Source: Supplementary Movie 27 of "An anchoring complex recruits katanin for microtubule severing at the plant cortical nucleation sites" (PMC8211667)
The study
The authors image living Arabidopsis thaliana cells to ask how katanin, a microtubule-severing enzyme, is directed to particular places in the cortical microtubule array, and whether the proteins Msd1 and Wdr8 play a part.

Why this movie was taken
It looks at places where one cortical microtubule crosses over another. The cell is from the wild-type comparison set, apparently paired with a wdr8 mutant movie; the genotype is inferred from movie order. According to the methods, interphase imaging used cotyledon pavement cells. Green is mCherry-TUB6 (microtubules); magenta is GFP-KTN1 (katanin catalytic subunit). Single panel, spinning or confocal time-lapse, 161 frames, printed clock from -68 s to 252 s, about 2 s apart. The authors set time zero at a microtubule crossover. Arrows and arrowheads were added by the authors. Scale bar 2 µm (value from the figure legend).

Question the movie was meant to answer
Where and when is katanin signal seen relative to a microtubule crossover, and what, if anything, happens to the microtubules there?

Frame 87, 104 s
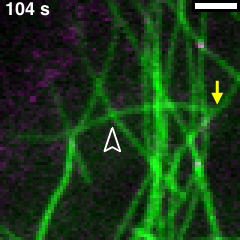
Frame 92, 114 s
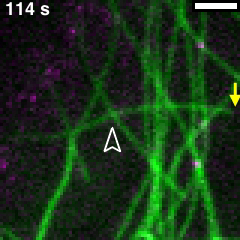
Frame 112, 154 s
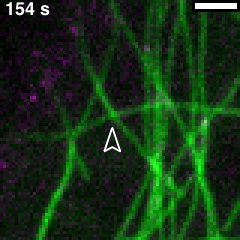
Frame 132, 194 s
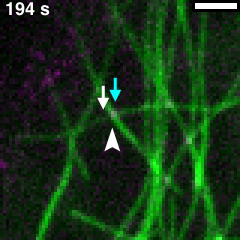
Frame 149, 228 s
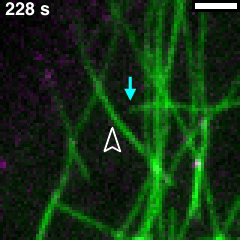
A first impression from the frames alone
Katanin comes to a 160 s old crossover only when a third polymer grows through it, and cuts the polymer that is not bundled. The frames show the crossover intact with no distinct KTN1 focus for about 160 s. The diagonal brightens from the apex toward the site from about 134 s. KTN1 first appears at 160 s, within seconds of that front passing, then flickers, strengthens by 188 s and is gone at 196 s as the crossing microtubule parts. The unbundled partner is lost and the reinforced diagonal survives. Inference: a passing tip or a new overlap may convert a silent crossover into a katanin site, so the age of the first contact is not the relevant clock. Bundling may also bias which partner is cut. One event could be coincidence.

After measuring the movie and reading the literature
Katanin sometimes follows a third microtubule's arrival
At a plant microtubule crossing that had stood for about 155 s, the cutting enzyme katanin appeared within seconds of a third microtubule growing through, but of five crossings scored by hand only two showed this order and three gained katanin with no newcomer, so the link may be chance.

Plant cortical microtubules cross constantly, and katanin cuts some crossings, usually the polymer on top. The reader proposed that katanin came to an old crossing only when a third polymer grew through it.

The count limits the claim. At five crossings in Movies 27 and 28 that I could score by hand, a newcomer preceded katanin at two and was absent at three. The decisive test, many crossings aligned to every later arrival with time-shuffled controls, could not be run at useful resolution; a crude version over 50 foci found no enrichment, but ranks even the known case at only 0.24.

The main sequence itself is real. A bright front moves down the diagonal from about 135 s, through the crossing at about 156 s, to the lower bundle at about 185 s, at roughly 4.4 µm/min. A travelling step is a growing polymer, not a focus change. Katanin is flat until 156 s save one weak frame at 146 s, appears at 158-160 s, pulses twice, peaks at 192 s and is gone at 196 s as the left half of the crossing polymer disappears. The thickened diagonal survives.

In the wdr8 movie an unmarked crossing (29,108) shows a similar order: a plus end climbs away from it at about 48 s, katanin comes at 58-60 s, and the lone oblique polymer is lost at about 102 s. It had also shown brief katanin at -26 to -22 s, and the newcomer's route in is unclear. Against these, (200,45) in Movie 27 and the marked site and (116,120) in Movie 28 gain katanin without a newcomer, and the main newcomer crosses the apex junction without drawing katanin.

So an arrival is neither necessary nor sufficient. That it helps is an untested inference; chance is likelier. At all five sites the dimmer polymer was lost, which fits bundling protection, suggested in a review from in-vitro MAP65-1 work, and equally the published rule that the overlying polymer is cut. Which lies on top cannot be seen. The newest polymer survived in the main event, so newness alone does not choose the victim.

Fig. 6a plots this event, including the pulses, but draws two polymers and not the third; text and supplement passages read do not mention it. The nearest opened paper is the review PMC10095862; what is left as new is the third-polymer order, at two of five sites. Key primary papers were not readable. Practical lesson: in this example, time since first contact is not a clean clock.

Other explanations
1. Chance, with stochastic recruitment: for, 3 of 5 onsets without a newcomer, post hoc choice of cases, no pooled enrichment; against, two short lags (a lag of 6 s or less in a roughly 160-190 s wait is about 3-4% for one pre-chosen event, which this was not). About 70%.
2. Focus or brightness change: rejected by ordered step times. Under 3% for the main event.
3. KTN1 present earlier below threshold: flat before 156 s save the 146 s frame. About 10%.
4. KTN1 riding the growing tip: no moving spot in the magenta kymograph. Under 5%.
5. Nucleation-site recruitment: no daughter branch seen at the main site, and the newcomer arrives from the apex; at Movie 28 the newcomer's origin is unclear, but wdr8 cells lack nucleation-site recruitment. About 5%.
6. Victim set by over/under order, not bundling: the published rule, equally compatible. About 65%.

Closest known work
Nearest opened: PMC10095862, review: katanin gathers at crossovers and cuts the overlying polymer; recruitment possibly by lattice defects; MAP65-1 bundling inhibits katanin binding in vitro (Burkart & Dixit 2019, cited there, not opened). Same: recruitment, victim and bundling idea. Left as new: a later, third polymer preceding KTN1 at an old crossover, seen at 2 of 5 sites.
PMC8211667 (opened): same event; lacks the third polymer.
PMC10095967 (opened): newer, overlying microtubule preferentially severed (citing Lindeboom 2013, not opened); pairwise only.
PMC4715342 (listing only): encounter catastrophe, not katanin.
Wightman & Turner 2007, Lindeboom 2013 and Zhang 2013 were not found in the searches and not read, so absence from print is not established.

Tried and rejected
Measurements against or unclear. (a) Pooled test of 50 foci, green step before onset against other times at the site: median rank 0.46, 5 of 50 at or below 0.1, as chance gives; the known case ranks only 0.24, so a null here is weak, and nucleation foci and drawn arrows are mixed in. (b) Three scored crossovers without a newcomer. (c) Apex crossed without KTN1. (d) Movie 28 (29,108) had brief KTN1 at -26 and -22 s, before the newcomer, and step times below that crossing are not ordered (row 117, 38 s; 123, 46 s; 129, 36 s), so the newcomer's route in is unclear; only its upward growth is clean. (e) Movie 27 (197,164), crowded: first KTN1 (62 s) precedes the step near 70 s, second (210 s) follows steps near 145 and 170-183 s by tens of seconds; not scored. (f) KTN1 blip at 146 s before the tip arrived. Sites were chosen for visibility, not blind.

